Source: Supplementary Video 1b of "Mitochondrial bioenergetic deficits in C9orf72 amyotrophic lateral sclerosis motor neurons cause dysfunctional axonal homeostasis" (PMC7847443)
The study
The authors make spinal motor neurons from induced pluripotent stem cells of ALS patients carrying the C9orf72 repeat expansion, and from gene-edited isogenic controls in which the expansion is corrected. They examine axons, mitochondrial transport and energy metabolism.

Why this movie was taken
It is the isogenic control half of a pair; its partner (Video 1a) shows a C9orf72 mutant neuron. Neurons were sparsely transduced with lentivirus expressing mitoDsRed2, which labels mitochondria (white on black here), and filmed live at 21 days after plating, at 37 °C with a 63X objective. One panel shows a stretch of a single axon of about 100 µm. Each frame is a maximum projection of a small z-stack, one every 5 s, from 0 to 295 s on the printed clock. Scale bar 10 µm. Which patient line, whether the stretch is proximal or distal, and which end faces the cell body are not stated.

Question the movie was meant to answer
Do the labelled mitochondria in this control axon move over 5 min, and if so how many, how far and in which direction?

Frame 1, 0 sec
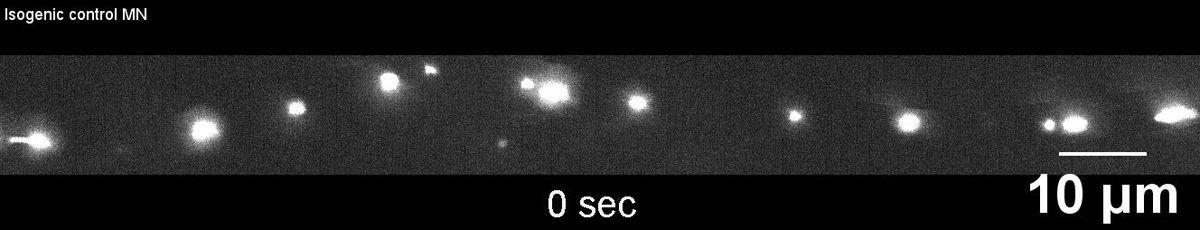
The control motor neuron supplies this stretch of axon with ATP and calcium buffering from mitochondria spread along it, labelled here by mitoDsRed2. The axon itself is unlabelled, so its course has to be inferred from about a dozen bright mitochondria that lie in a gently wavering file. They sit singly or in close pairs, mostly several to more than 15 µm apart. Most look round or slightly oval, while the one at the left end carries a thin extension; saturated signal makes the brightest look bigger than they are, so a pair and a single organelle can be hard to tell apart.

In other neurons, kinesin-1 carries mitochondria outward along axonal microtubules and dynein carries them back, both through Miro/TRAK adaptors, while anchors such as syntaphilin hold many in place. At any moment most mature axonal mitochondria are parked. The movie asks how many move here once the repeat expansion is corrected.

One frame cannot separate parked from travelling organelles, and without knowing where the soma lies, direction cannot be called anterograde or retrograde. A faint spot lies off the main file, below the large central mitochondrion; it may be a weakly labelled mitochondrion in a neighbouring neurite, or not a mitochondrion at all.

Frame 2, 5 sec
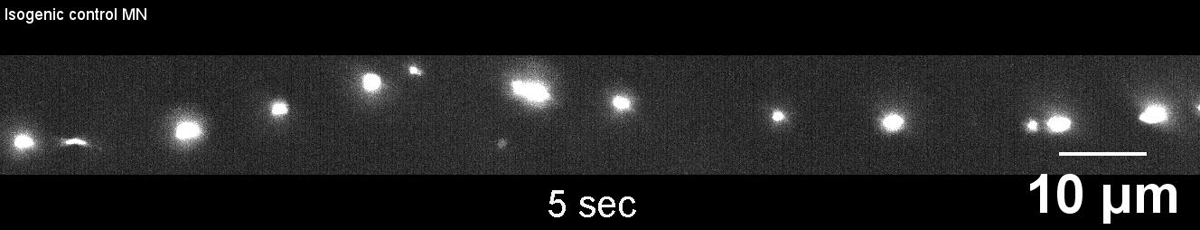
One mitochondrion has probably made a fast run. The thin body at the left end now lies on the other side of its round neighbour, so my earlier "extension" is better read as a separate slender mitochondrion overlapping it. If it is the same organelle, it travelled about 8 µm relative to its neighbours in 5 s, roughly 1.7 µm/s. That is fast but plausible for motor transport along microtubules, and much too directed for diffusion. With no soma in view, it could be kinesin or dynein at work.

Most other mitochondria shift about 2 µm the opposite way while keeping their spacing, so they are effectively parked while the whole axon or the field slides. The faint off-file spot stays put, so it is probably not in this axon and may even be an optical artefact.

In the central pair, the smaller mitochondrion closes about 1 µm on the larger until their signals merge. That shows contact or overlap, not fusion.

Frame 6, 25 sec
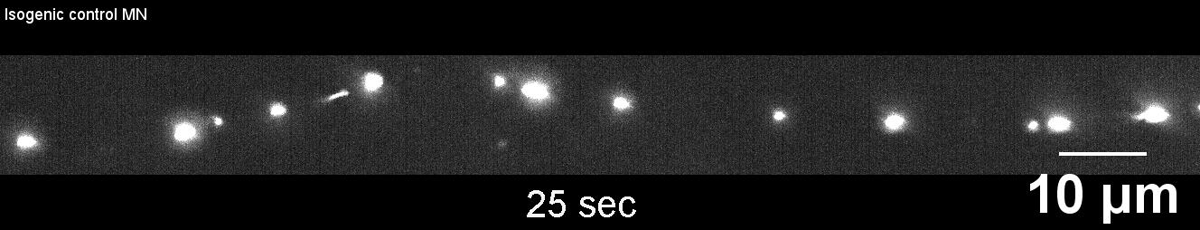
The corrected axon is moving mitochondria in both directions at once. The slender mitochondrion keeps running rightward past the second and third parked organelles, covering about 30 µm in 20 s (1.5 µm/s), which supports the motor-driven run I suspected. A small mitochondrion, which I had wrongly left among the parked ones, starts just beyond the fourth organelle and travels about 23 µm leftward (1.1 µm/s). The two appear to pass each other near 20 s. Their signals overlap there, so identities are inferred; a double reversal is possible but would need a less simple path.

Axonal microtubules are generally uniformly oriented, plus ends outward, so opposite runs probably mean kinesin and dynein are both active, though which is which stays unknown.

The parked mitochondria barely shift and do not block the traffic. In the central pair, the smaller one creeps about 2 µm away from the larger, arguing against fusion. A point now projecting from the rightmost mitochondrion may be another traveller.

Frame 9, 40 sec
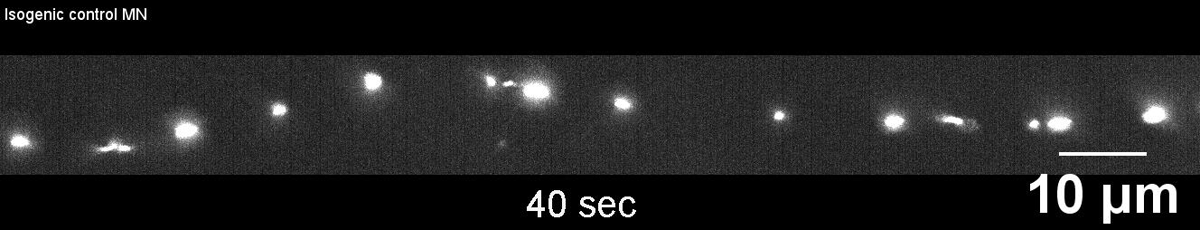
The corrected axon now carries at least three motor-driven mitochondria. The first slender runner continues rightward about 20 µm in 15 s, passing the fourth parked organelle and the smaller central one. Its pace drops from about 1.7 to 1 µm/s, perhaps as fewer motors engage or crowding adds drag. The point I suspected at the rightmost organelle is indeed a traveller: it runs about 21 µm leftward (1.4 µm/s), past both members of the neighbouring pair without displacing them. A new slender mitochondrion apparently enters from the left edge and covers about 8 µm rightward in the last 5 s.

The earlier small leftward traveller creeps only about 1 µm, then merges with the signal of the second parked organelle. It may have paused or docked there, or it may have run on and now overlap the newcomer, whose shape looks lobed.

The large organelles remain parked, consistent with anchoring, while motors carry others past on what are probably separate tracks.

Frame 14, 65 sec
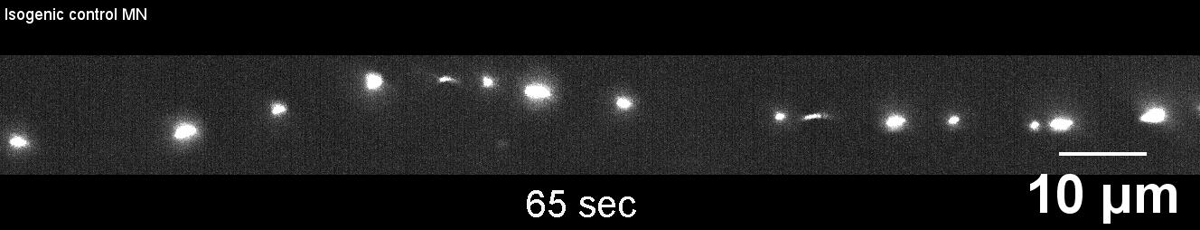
The axon keeps its two-way traffic going, with two slender mitochondria now following each other rightward. The leader covers about 35 µm in 25 s (1.4 µm/s), so its earlier slowdown was temporary. The follower covers about 37 µm (1.5 µm/s), a similar pace suggesting the same motor type drives both.

The lobed body at 40 s was two mitochondria crossing. It splits, and the earlier small traveller continues leftward about 12 µm and leaves the field, so it had not docked for long, if at all.

The leftward traveller from the right end has stopped between two parked organelles. It now jitters by about 1 µm, probably because its motors have disengaged or it has been tethered. It looks compact once halted, so motion during the z-stack may exaggerate the runners' slenderness.

The second parked organelle shifts about 1 µm rightward as the follower passes, then returns. An elastic tether could explain this, but it is a single brief excursion. The other parked organelles hold their places.

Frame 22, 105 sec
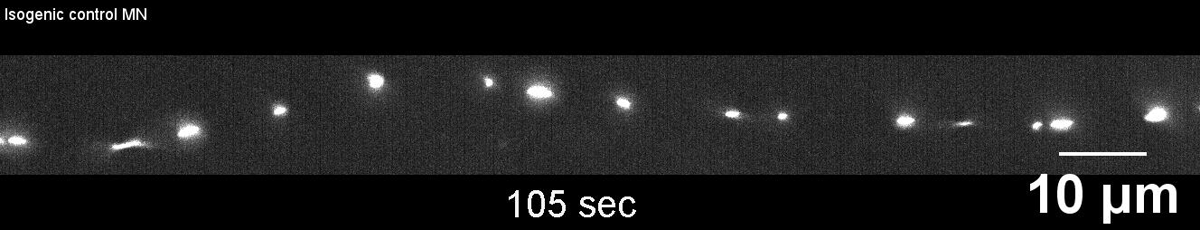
The corrected axon keeps trafficking both ways, and the leftward traveller that had halted between two parked organelles was only pausing, which weakens my suggestion of a firm tether. It first creeps about 4 µm, until 95 s, to the parked organelle on its left, then runs about 21 µm in 10 s, roughly 2 µm/s; its motors have probably re-engaged. It apparently crosses the rightward follower beside that organelle between 95 and 105 s; no reversal is needed to explain this.

The follower covers about 59 µm in 40 s (1.5 µm/s), while the leader reaches the rightmost large organelle by 85 s and then disappears, probably beyond the field. A third slender mitochondrion has entered from the left and moves rightward at about 1.2 µm/s, so the supply is repeated. Another small one now sits at the left edge.

The large parked organelle at the crossing shifts about 1 µm rightward between 100 and 105 s. Two runners pass it in these seconds and it had already been drifting that way, so contact or drag on a compliant anchor is possible, but no single runner can be credited.

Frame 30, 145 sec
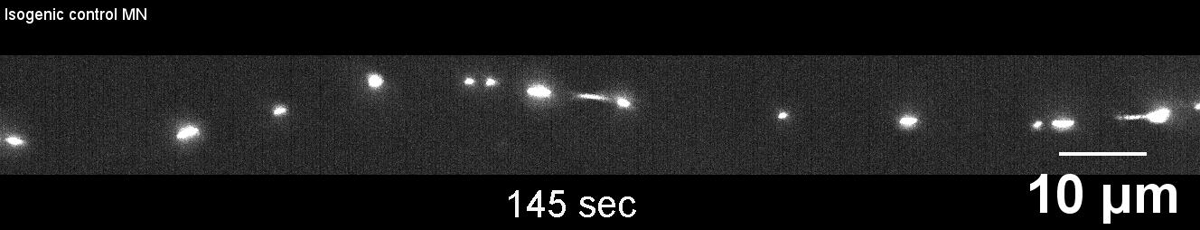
The corrected axon keeps its two-way traffic going, but both tracked runners now move in a stop-and-go way. The third rightward mitochondrion covers about 53 µm net in 40 s. It starts near 2 µm/s, then stalls and slips back about 1 µm beside the fourth parked organelle at 120–125 s, before running on to the one right of the central pair. The leftward traveller runs about 9 µm in 5 s, approaching that same organelle, slips back about 3 µm by 115 s and hesitates until 120 s. It then passes it and ends compact beside the smaller central one. The two probably cross near the central pair, where their signals overlap.

Both hesitate near parked mitochondria, so these may hinder traffic briefly, contrary to my earlier view; in zebrafish axons a stationary mitochondrion does raise the chance that a passing one pauses (PMC6579510). The leftward one hesitates several micrometres short, however, so a change in which motors are engaged could equally explain it.

The follower reaches the rightmost large organelle by 120 s and disappears. The slender body there at 145 s is either a new leftward entrant or the follower returning.

The organelle I thought was nudged has not sprung back and wavers with no runner nearby, weakening the elastic-tether idea.

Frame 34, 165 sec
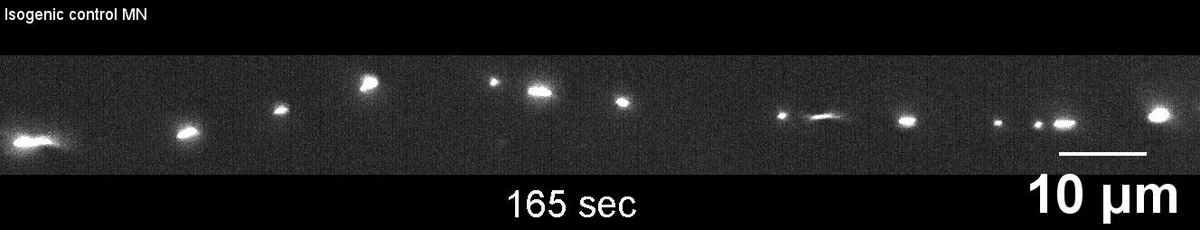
The corrected axon keeps its two-way traffic, but each runner sets its own pace. The third rightward mitochondrion covers about 27 µm, slowing from about 1.7 to 0.9 µm/s as it passes the parked organelle ahead of it. The candidate at the right end is confirmed as a leftward traveller, now compact, though whether it is new or the returning follower stays open. It covers about 15 µm and is fastest (over 1 µm/s) while passing the right-hand pair, so parked mitochondria do not consistently hinder traffic.

The older leftward traveller leaves the smaller central organelle after 150 s. It briefly stretches to about 6 µm, starting where it had paused, which favours motion during the z-stack over true elongation. It then vanishes beside the fourth parked organelle, whose signal becomes lopsided, so it has probably stopped there.

At the left edge, a bright elongated mitochondrion, or two overlapping, shifts a few micrometres rightward by 165 s, perhaps starting another run. The other parked organelles stay put.

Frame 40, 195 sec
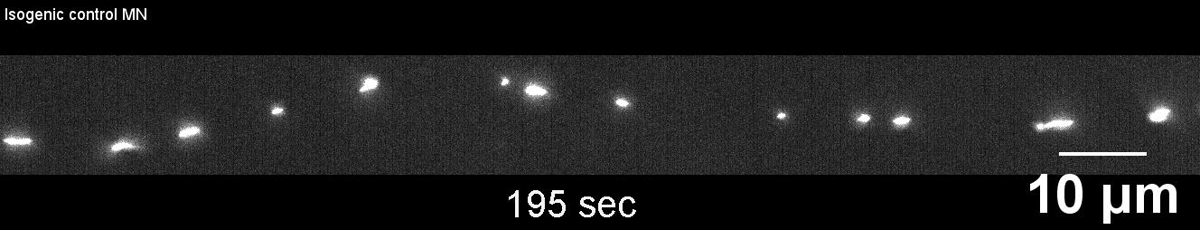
The corrected axon keeps transporting in both directions, while individual mitochondria switch between running, pausing and reversing. A new leftward traveller emerges from the right end by 170 s and runs about 28 µm in 20 s at a steady 1.4 µm/s, past the right-hand pair. As it leaves, the rightmost organelle loses the extra signal it had carried earlier, so this one had probably been waiting there. The earlier leftward one waits until 170 s, then covers about 17 µm less evenly; by 195 s the two probably overlap just beyond the next parked organelle. The third rightward runner apparently lingers beside that organelle at 175–180 s, then reaches the right-hand pair. Several signals overlap there, so identities rest on the simplest paths.

At the left edge the elongated signal separates into two bodies. The one that stays is longer and brighter than the former resident, so a newcomer has probably parked beside it. The other advances, backs up about 3 µm by 185 s, then runs over 6 µm rightward. Such reversals show that the dominant motor can switch; purified TRAK adaptors tend to avoid a kinesin–dynein tug-of-war (PMC10011603), so alternating engagement is as plausible as direct competition.

The smaller central organelle creeps about 1 µm toward its larger neighbour; other parked mitochondria hold.

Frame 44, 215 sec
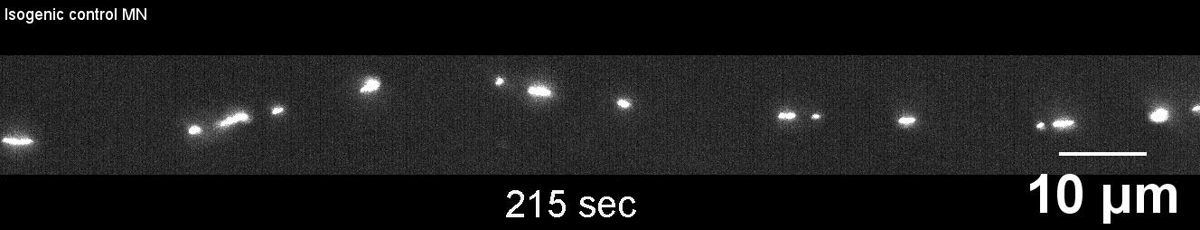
The corrected axon lets one mitochondrion leave while others stall, so traffic continues but is uneven. The third rightward runner clears the right-hand pair by 200 s, passes the rightmost large organelle at about 1.2–1.4 µm/s and reaches the field edge by 210 s. The body still there at 215 s may be it pausing or a new entrant.

The two overlapping leftward travellers separate at 200 s. Each covers roughly 6–7 µm, then halts beside the next small parked organelle, forming a row of three at 210 s; one slips back about 1 µm. Halting together suggests a local obstacle or docking site, though chance is possible.

On the left, the rightward mitochondrion merges with the second parked organelle at 205–210 s. By 215 s the parked site keeps only about half its signal, and a slender body about 5 µm beyond it is brighter than the runner that arrived, while the total is little changed. The simplest reading is that the runner passed through and part of the parked signal went with it, either a second mitochondrion that had lain there unresolved or a fission product. Saturation keeps this provisional, and overlap cannot establish fusion.

The smaller central organelle only jitters, so its earlier creep was not sustained.

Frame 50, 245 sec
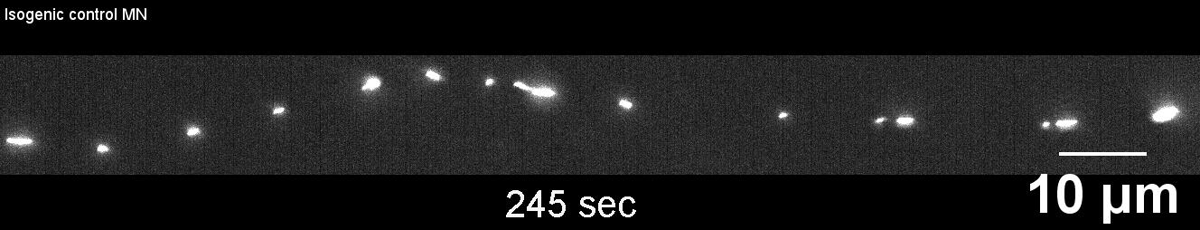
The corrected axon disperses the row of three mitochondria in opposite directions, so any docking there was brief. One runs leftward about 17 µm from 220 s at 0.9–1.3 µm/s, pauses at the next parked organelle (235–240 s), then probably jumps 11–12 µm to the large central one, over 2 µm/s. Another former leftward traveller creeps about 7 µm rightward in steps, so it has apparently switched its dominant motor; the third, the parked resident, holds.

On the left, the slender rightward mitochondrion covers about 14 µm, lingers at the fourth parked organelle (230–240 s), then apparently leaves about 7 µm beyond it. A small mitochondrion appears on the left flank of the second parked organelle at 220 s, runs about 9 µm leftward and stops by 230 s. As it appears, the slender body loses a similar amount of signal, so the small one probably parted from it and ran back past the parked organelle.

That traveller halts with no labelled mitochondrion beside it, so pausing does not require one; microtubule ends, calcium or unlabelled cargo could also stop motors.

At the right end, a small body wavers at the edge; from 235 s the rightmost organelle is about half as bright again and extends outward, so at least one mitochondrion has probably come to lie over it.

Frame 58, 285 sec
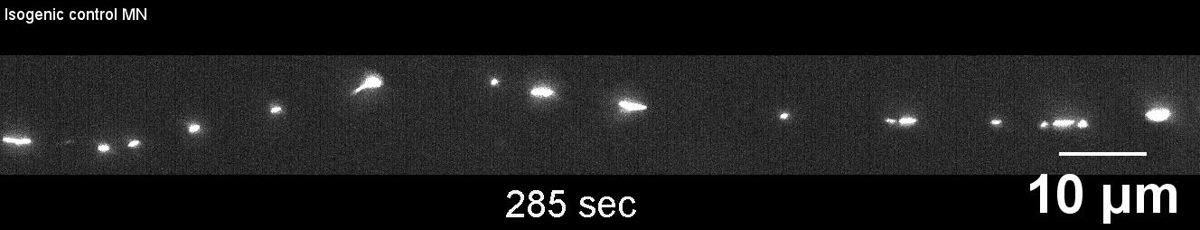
The corrected axon is still trafficking in both directions and recruiting new mitochondria near the end of the recording. The leftward traveller paused at the large central mitochondrion resumes after 250 s and passes the fourth, third and second parked organelles, covering about 45 µm in 35 s (1.3 µm/s) before slowing beyond the second. A newcomer enters from the left edge at 250 s and covers roughly 40 µm rightward, slowing at the fourth. The two apparently cross near 275 s.

The earlier slender rightward mitochondrion progresses less evenly, about 24 µm in 40 s, reaching and starting to pass the organelle right of the central pair. I infer that it and the leftward runner crossed around 255 s; otherwise both must have reversed.

At the right end, one mitochondrion has run off leftward by 260 s, probably one that had been lying over the rightmost organelle, while another enters behind it from the edge. The first covers about 12 µm and nearly stops by 280 s. By then a second, probably the entrant, has left the rightmost organelle, and it slows beside the right-hand pair.

The small mitochondrion that halted by 230 s shifts about 1 µm rightward as the newcomer passes, then settles back. Some stops thus outlast brief pauses while still yielding a little, which fits a compliant anchor.

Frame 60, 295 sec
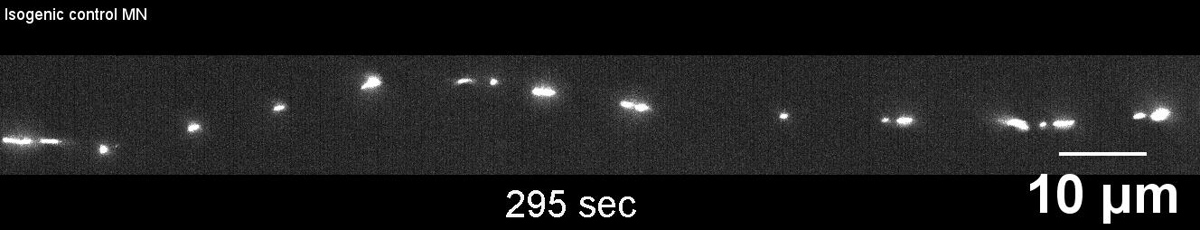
The corrected axon is still moving mitochondria both ways when the recording ends. The leftward runner probably passes the small mitochondrion halted since 230 s and nears the left edge, about 9–10 µm in 10 s. The rightward newcomer clears the fourth parked organelle and covers roughly 12 µm, nearing the smaller central one. The uneven rightward mitochondrion slips back, then protrudes again beside the organelle right of the central pair, so it has not yet cleared it.

At the right-hand pair, the slowed leftward entrant resumes, running about 8 µm past both members to overlap another mitochondrion that has crept about 1–2 µm toward it. A small body now emerges on the left of the rightmost organelle, probably another entrant.

Over five minutes, about five mitochondria ran rightward and at least as many leftward, though overlaps make counts and distances approximate. Many covered tens of micrometres at 1–2 µm/s, while most large ones stayed parked. The movie therefore shows robust bidirectional transport, but cannot say which direction is anterograde or, alone, what the repeat expansion changes.

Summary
The control motor neuron distributes mitochondria along its axon by keeping most large ones parked while others travel past. About a dozen mitoDsRed2-labelled mitochondria were present at 0 s, and most of the large ones held their places for five minutes, which fits anchoring. Slender runners moved at about 1–2 µm/s, too fast and directed for diffusion. From other neurons, the likely motors are kinesin and dynein on microtubules.

Opposing runners apparently crossed by 25 s and again near 40 s. A leader and follower ran rightward until about 85 and 120 s. A leftward traveller paused around 65 s and restarted by 90 s, and from 105 s stop-and-go motion became more evident. Two leftward travellers halted beside a small parked organelle at 210 s and dispersed by 245 s, one of them having reversed. New mitochondria kept entering from both ends, and two-way traffic was still running at 295 s, with no sign of a general halt.

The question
Yes: labelled mitochondria move in this control axon, and the movie shows this clearly. About five ran rightward and roughly five to eight leftward. The ranges reflect overlapping signals and 5 s sampling, which make some identities inferences. Many covered tens of micrometres, and the first two rightward runners each probably covered over 100 µm before disappearing near the right end. Frames at 5–85 s show the clearest runs, 170–190 s a steady leftward run, and 250–295 s continued traffic.

Direction is only partly answered. Traffic is bidirectional, but without the soma's position it cannot be called anterograde or retrograde. The paired mutant axon (Video 1a) shows one long run and a few shorter ones, mostly in its first 75 s, so it is visibly quieter; one axon of each cannot establish what the repeat expansion changes.

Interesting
1. Parked sites may lose and gain mitochondria. The second parked organelle lost about half its signal as a runner passed at 205–215 s, and a small mitochondrion then ran back leftward and stopped by 230 s, staying to the end. The combined signal of site and runner changed little, so bleaching alone is unlikely. At the left edge, the parked body became longer after newcomers arrived by 170 s. Confidence is moderate, since saturation limits the accounting and separation of overlapping organelles cannot be told from fission. Photoactivating one parked mitochondrion would test this.

2. Pausing has no single evident cause. Runners stalled beside or a few micrometres from parked mitochondria at 115–125 and 210 s, yet others passed freely, and one stopped by 230 s with no labelled neighbour and stayed. In zebrafish axons stationary mitochondria do make passing ones pause more (PMC6579510); local calcium, microtubule ends or unlabelled cargo could also be responsible. The pauses are clear, but their cause is a guess. Imaging calcium, microtubules and lysosomes alongside, then disrupting syntaphilin or Miro, could separate these.

3. Opposing runners apparently cross without lasting blockage, near 20, 40, 95–105 and 275 s, suggesting separate tracks. Confidence is moderate, because double reversals are possible. Faster two-colour imaging of sparsely photoconverted mitochondria, followed by super-resolution of microtubules, would test it.

